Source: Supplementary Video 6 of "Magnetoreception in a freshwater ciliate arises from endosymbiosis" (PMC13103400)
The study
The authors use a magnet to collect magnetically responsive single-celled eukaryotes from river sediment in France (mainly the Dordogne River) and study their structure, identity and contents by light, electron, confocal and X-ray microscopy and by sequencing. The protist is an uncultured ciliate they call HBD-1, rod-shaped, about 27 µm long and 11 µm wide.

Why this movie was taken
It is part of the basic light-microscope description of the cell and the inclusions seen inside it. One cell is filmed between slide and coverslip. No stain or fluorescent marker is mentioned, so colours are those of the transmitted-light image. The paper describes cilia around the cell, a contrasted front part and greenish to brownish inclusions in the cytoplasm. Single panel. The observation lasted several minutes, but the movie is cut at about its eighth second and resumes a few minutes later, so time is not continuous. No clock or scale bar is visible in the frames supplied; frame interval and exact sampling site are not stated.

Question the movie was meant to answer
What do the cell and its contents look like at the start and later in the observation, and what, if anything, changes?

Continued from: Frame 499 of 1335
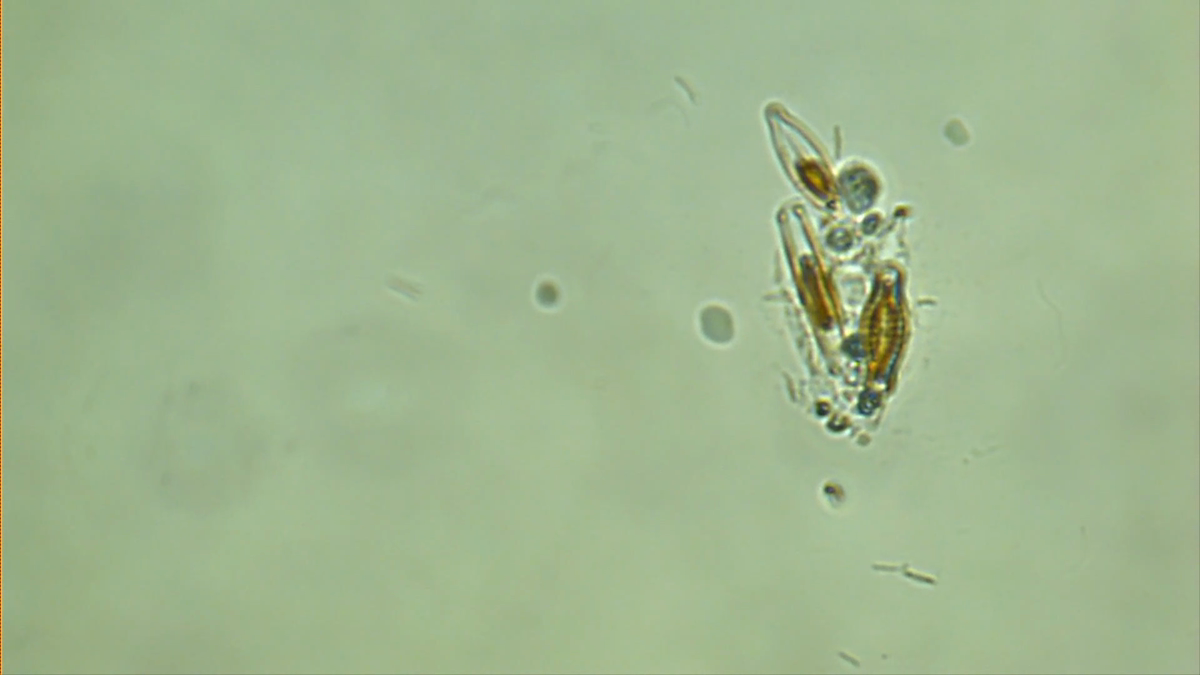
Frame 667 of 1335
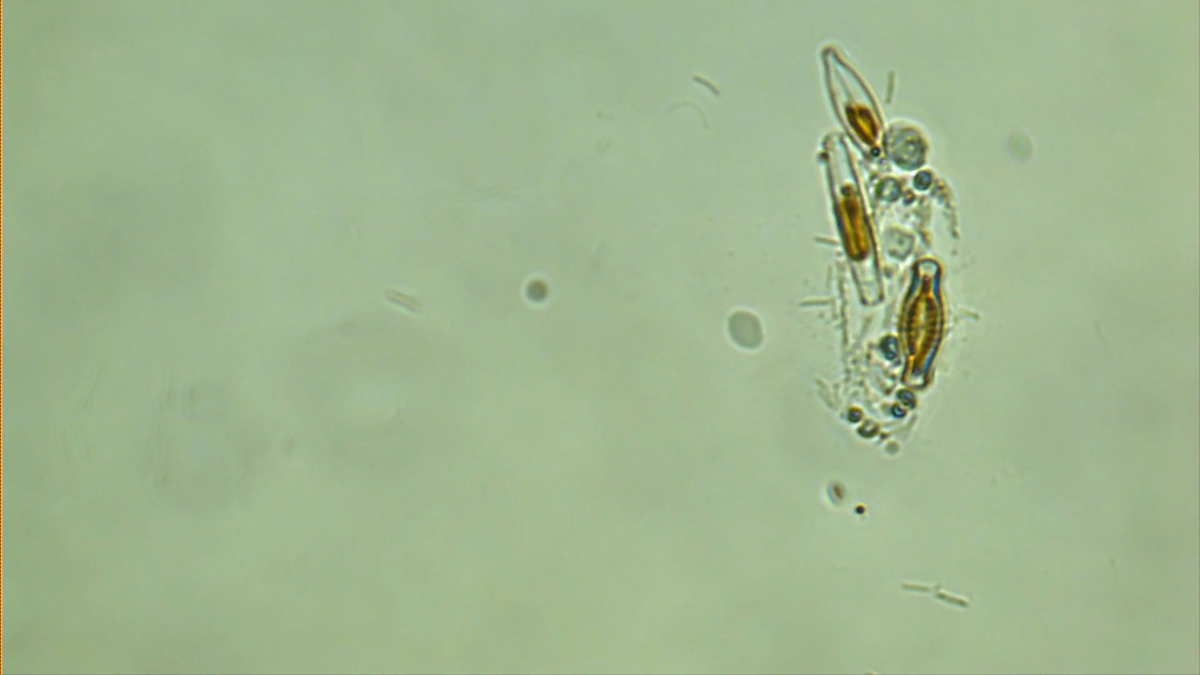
The ciliate's remains are still being drawn out, fastest early in the interval and about half as fast later: the cluster lengthens by nearly a fifth. The elongated diatom beside the fullest one slides away from it mainly along its own length, so the two, once lying side by side, now barely overlap. It also passes the granular body, mostly early in the interval, while the outward-tilted diatom moves off with it and swings slightly toward the cluster's long axis.

That alignment fits pulling by flow on weak cytoplasm or membrane, since nearby bacteria and particles also drift unequally. Gliding by the lengthwise-moving diatom cannot be excluded, but its neighbour's movement makes passive stretching more likely. The globules stay near the fullest diatom, so some attachment probably persists.

The elongated diatom now shows a nearly rectangular case, clear at both ends, with its pigment confined to the middle. Focus or tilt reveals this; the pigment itself has not visibly shrunk or leaked. The stiff rods on the flank show no beat, so bacteria fit them better than active cilia.

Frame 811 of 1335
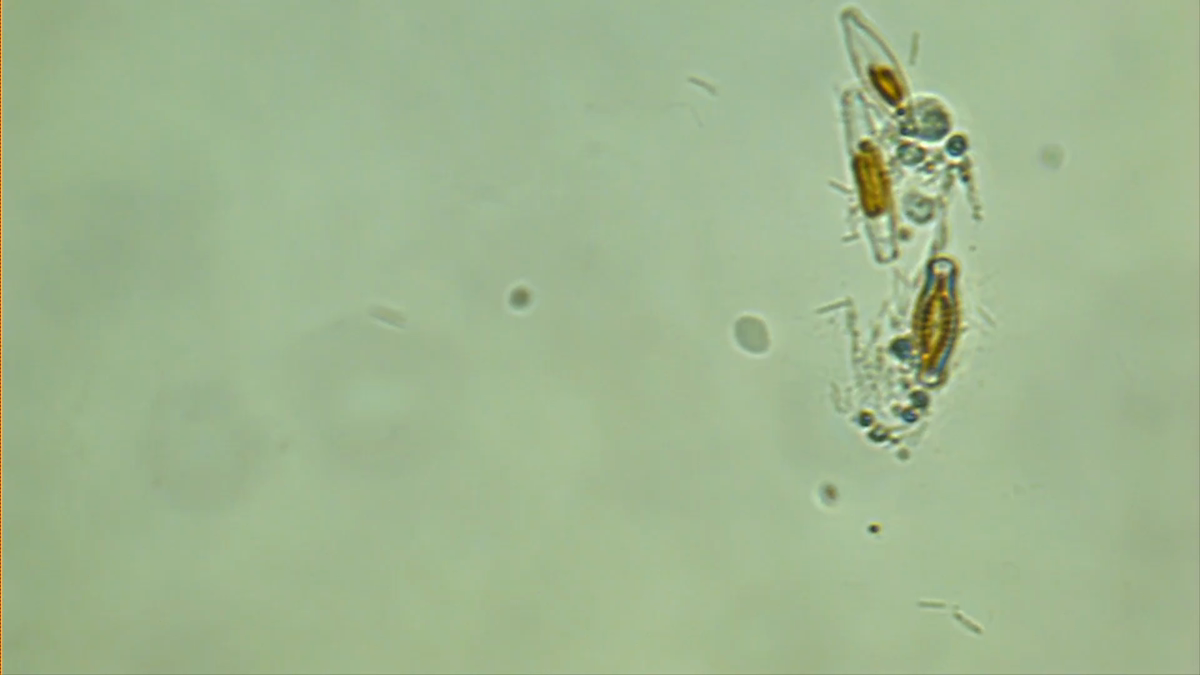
The ciliate's remains are now separating into two groups joined by little more than strands. The two partly emptied diatoms, the granular body and their nearby globules draw away from the fullest diatom, whose own globules stay beside it. The cluster lengthens by about another tenth, and the elongated diatom, which still slightly overlapped the fullest one, now ends level with its near tip. The separation is steady, without a snap, as expected if soft residual cytoplasm or membrane is thinning under a weak pull. A fine strand between the groups becomes clearer, while the ragged flank parts, its attached rods going with whichever half they sit on.

Vesicles and diatoms move off together with little change in arrangement, which weakens the earlier possibility of diatom gliding. Free particles drift in different directions, so uneven flow remains the likely pull. The elongated diatom's pigment looks broader, with lengthwise bands, probably because the case rolled or focus changed; no leakage is visible.

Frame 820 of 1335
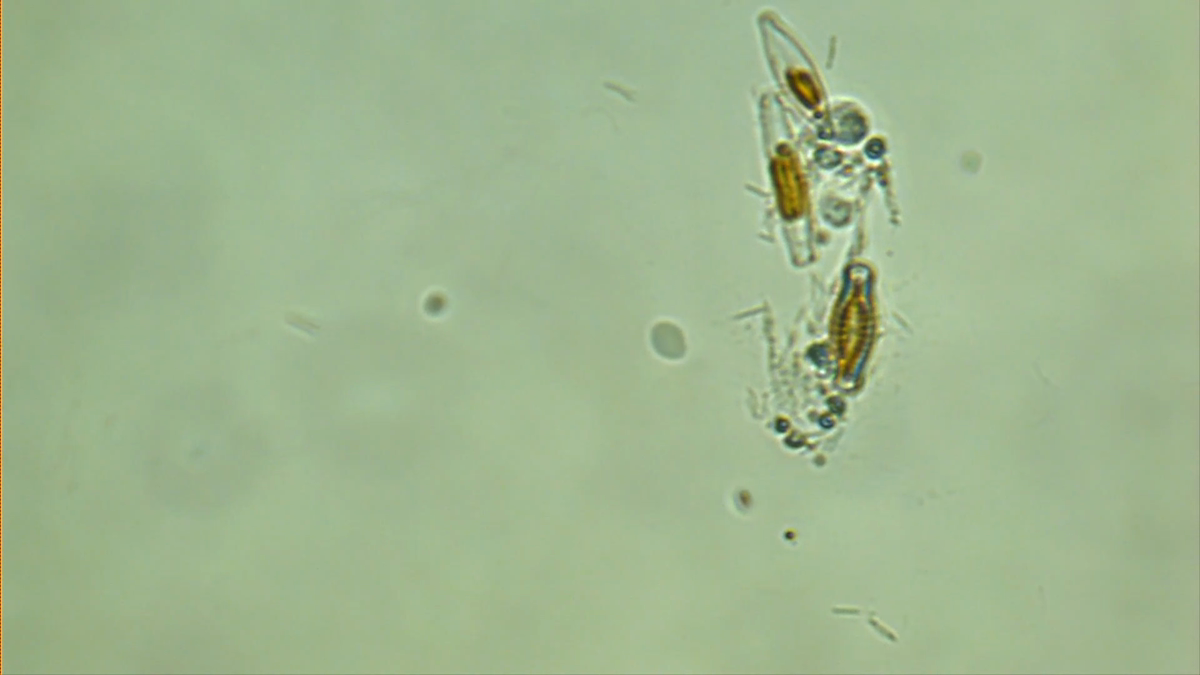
The ciliate's remains keep parting slowly beneath another shared movement. Both halves, the detached bacteria and the free particles all travel the same way by nearly the same distance, so the slide was probably moved again. This is not swimming or gliding. Relative to the fullest diatom, the elongated one still draws away by about a quarter of a micrometre, taking the intact cell as 27 µm long, close to the rate just before, so the slow thinning goes on.

The fine strand still spans the two halves through this shared movement, without snapping. The two groups also keep their angle to each other. That fits a remaining link of cytoplasm or membrane that stretches slowly, though the shared movement does not test its strength. The diatoms' pigment and the globules keep their size, with no sign of leakage or bursting, and the rods on the flanks show no beat.

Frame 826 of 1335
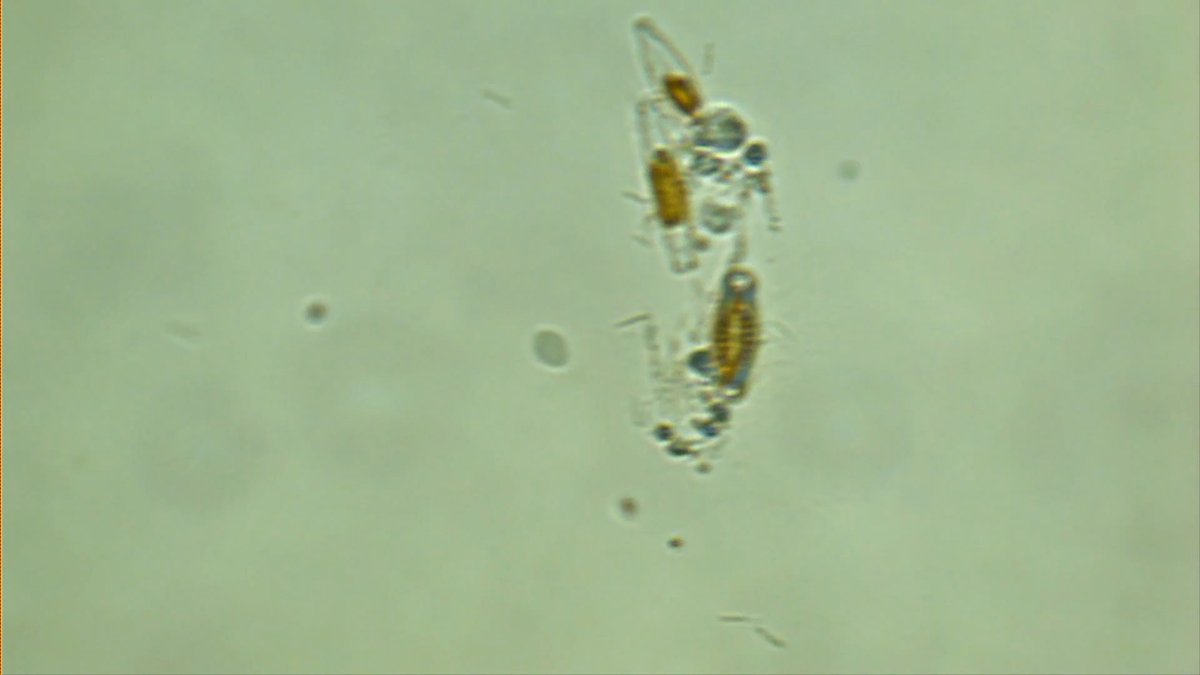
The ciliate's remains part only very slightly: both halves, the loose bacteria and distant particles move together by nearly the same distance, so the slide was probably moved again. The opening between the halves, near the limit of what can be measured here, fits continued slow thinning of the link. The strand persists through this larger shift, although shared movement puts little strain on it. Nothing in it indicates swimming or diatom gliding.

A focus change now shows the fullest diatom's cross-bars as two rows flanking a clearer lengthwise strip. This patterned wall again fits a pennate diatom; the strip could be a plain axial zone of the silica case or a gap between plastids, which this view cannot separate. In the elongated diatom, the lengthwise bands merge into a more uniform pigmented block of similar size. Their fading with focus suggests depth within the plastid material rather than ongoing digestion or leakage. The small droplet at the end of that pigment fades for the same reason.

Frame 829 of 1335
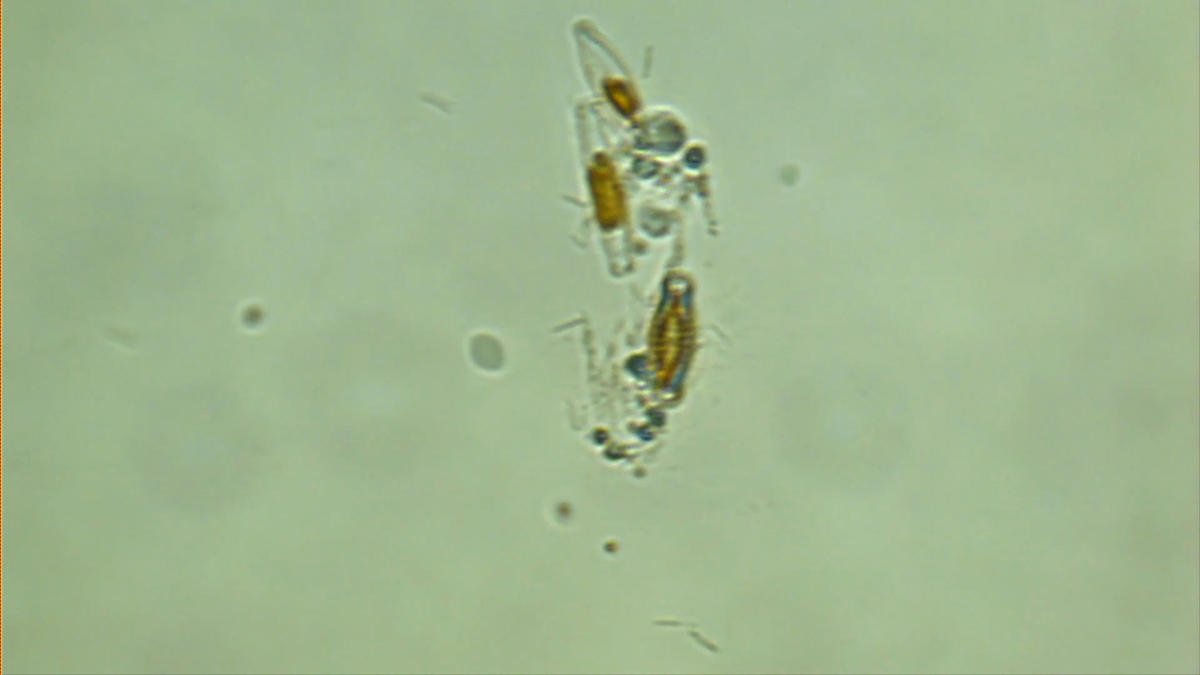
The ciliate's remains did not visibly separate further. Both halves, the attached and free bacteria and distant particles again travel the same way by nearly the same distance, so the slide was probably still being moved. The fine strand, the gap between the halves and the angles of the diatoms all persist, so residual cytoplasm or membrane probably still links the two groups. Nothing indicates swimming, ciliary beating or diatom gliding.

A slight focus change sharpens the fullest diatom's edge, and its narrow ends and swollen middle stand out as one continuous, unbroken case. Its pigment now looks like darker margins around a paler, lens-shaped centre that tapers toward both ends. That leans toward plastid material lying along the sides with less pigment between, although overlapping wall and contents could give the same look. The pigment in the other two diatoms keeps its extent, with no sign of leakage.

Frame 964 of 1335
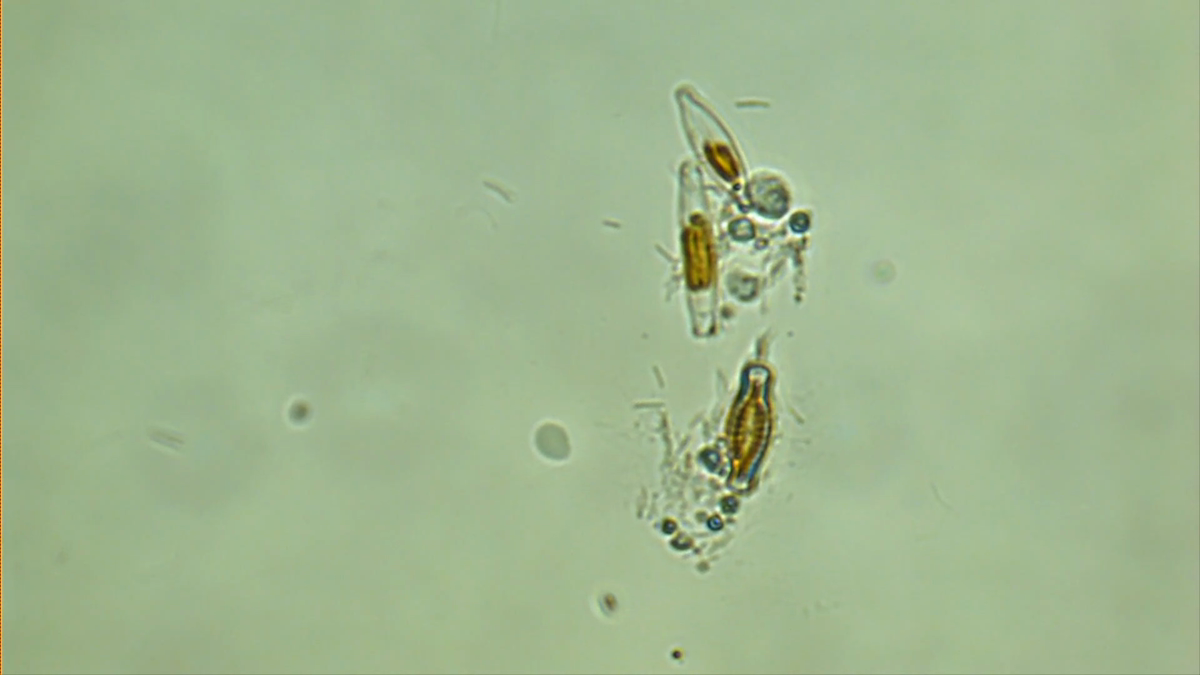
The ciliate's remains keep pulling apart, and their last visible link is failing. The gap between the elongated and fullest diatoms opens steadily, slowing slightly, and the cluster lengthens by about 6%. The strand fades from the end away from the fullest diatom, leaving a short tapered stub on that diatom's tip. It has probably thinned to breaking, although a part too thin or out of focus could still connect the halves. There is no snap or recoil, as expected of soft residual cytoplasm or membrane.

Within the upper group, the elongated diatom swings away from the outward-tilted one, widening their angle, so that group is loosening too. A free rod, probably a bacterium, turns through roughly a right angle nearby without travelling off, which fits passive tumbling in weak flow better than swimming.

Sharper focus restores the elongated diatom's lengthwise bands and end droplet, confirming that they had faded optically. Its silica case and pigment show no leakage.

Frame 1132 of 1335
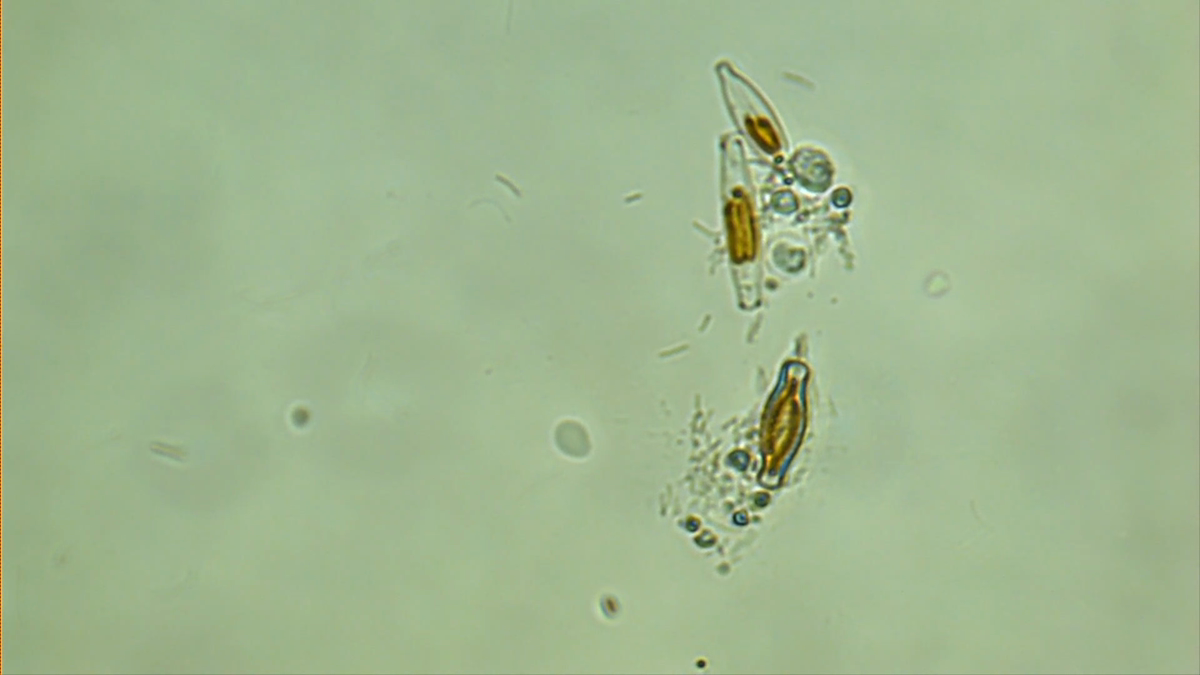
The ciliate's remains now behave as two separate pieces, with no visible strand between them. The gap between the elongated and fullest diatoms nearly doubles, slowly at first and fastest at the end. The stub stays on the fullest diatom's tip without recoiling, and a short rod lies free in the gap; it could be a strand fragment or a bacterium coming into focus. The late acceleration fits a lost link or stronger flow, though a very thin tie may remain.

Two rods leave the fullest diatom's flank together and turn as they move into the gap, travelling farther along the line of separation than the upper group does. Uneven flow is thus probably carrying both debris and bacteria, although bacterial motility cannot be excluded. The upper group's two diatoms, granular body and vesicles keep nearly the same spacing, so its internal loosening has paused and residual material probably still binds it.

The fullest diatom's cross-bars fade with focus. All three silica cases still hold their pigment, with no visible leakage.

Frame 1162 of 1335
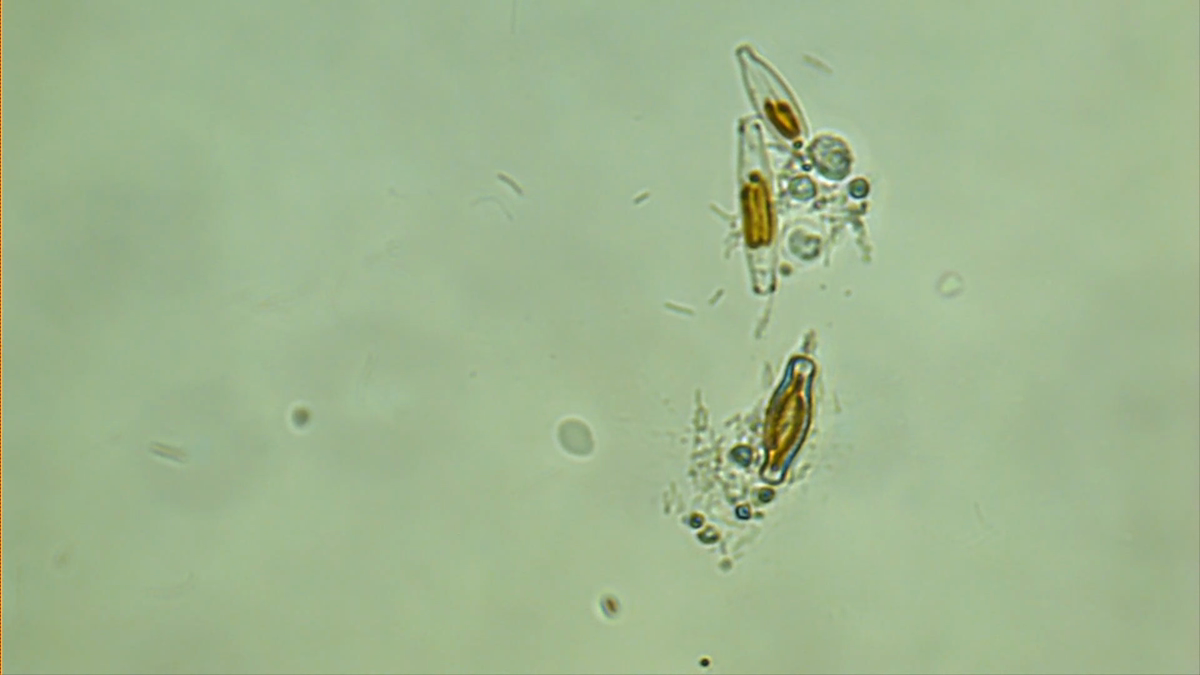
The two pieces of the ciliate drift apart about twice as fast as just before, with no sign that anything pulls back. The gap between the elongated and fullest diatoms grows by about a quarter, and the stub stays on the fullest diatom's tip. Distant particles stay nearly still, so the slide has not moved and the drift is local.

The upper group travels farthest and turns only slightly, with its two diatoms, granular body and vesicles keeping almost the same spacing. Residual cytoplasm or membrane thus probably still binds it internally. The short rod in the gap moves at an intermediate rate and lags behind the elongated diatom, so it no longer looks tied to either half.

The two rods shed from the flank outrun the upper group, and the longer one turns gradually by about 40 degrees. Smooth turning and unequal speeds fit sheared flow, probably carrying bacteria passively, though slow swimming is not excluded. Diatom pigment shows no leakage.

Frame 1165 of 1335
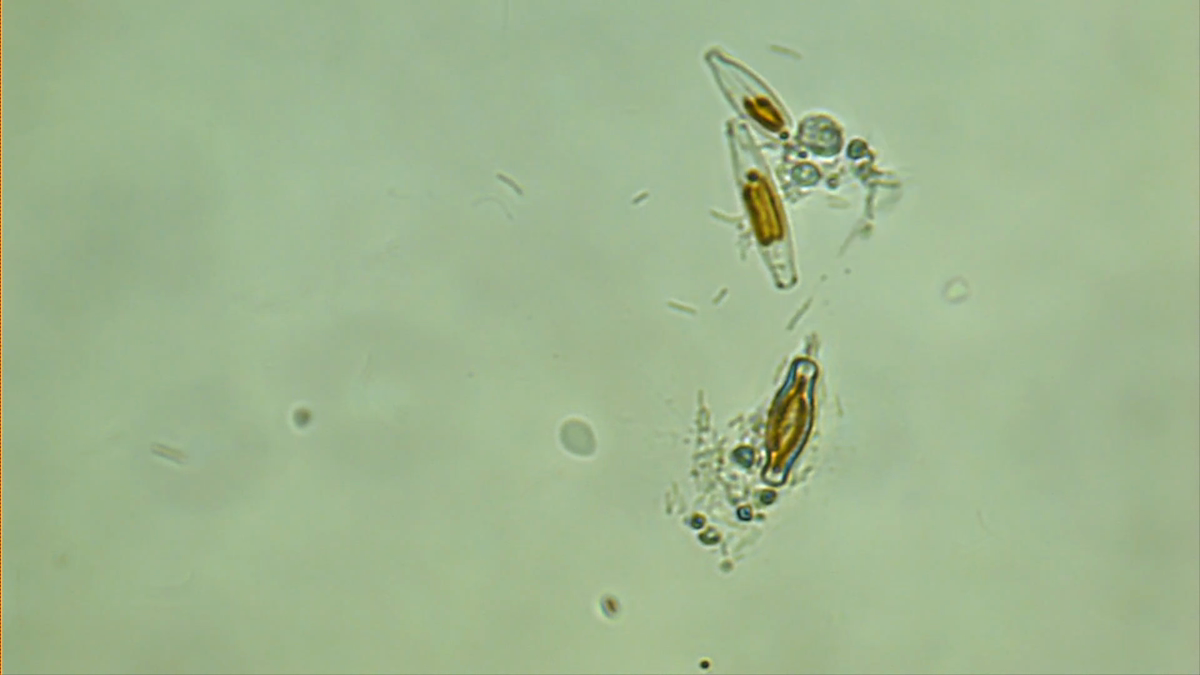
A rounded vesicle is torn from its place in the ciliate's remains, the first abrupt event since the cut. The vesicle beside the outer part of the elongated diatom and the small globule next to it both vanish within three frames, leaving no outline there. Their neighbours are jolted in the same instant: both partly emptied diatoms swing the same way by roughly 10 to 12 degrees, and the elongated one's tip moves toward the vacated space. The ragged strands on the other side are thrown outward, and a faint curved film about as wide as the vesicle now lies among them. It could be torn membrane, or the vesicle itself being flung across the group and out of focus, so a burst and an ejection are both possible.

Distant bacteria and the fullest diatom barely move, so the impulse is local and not slide movement. A stretched or osmotically swollen membrane giving way, or a taut attachment snapping, could release such force; nothing in the image shows which. The free rods nearest the group also jump, probably in the displaced fluid.

The granular body and smaller vesicle survive, and the diatoms' pigment shows no leakage. The two diatoms swing together, so residual material probably still joins them.

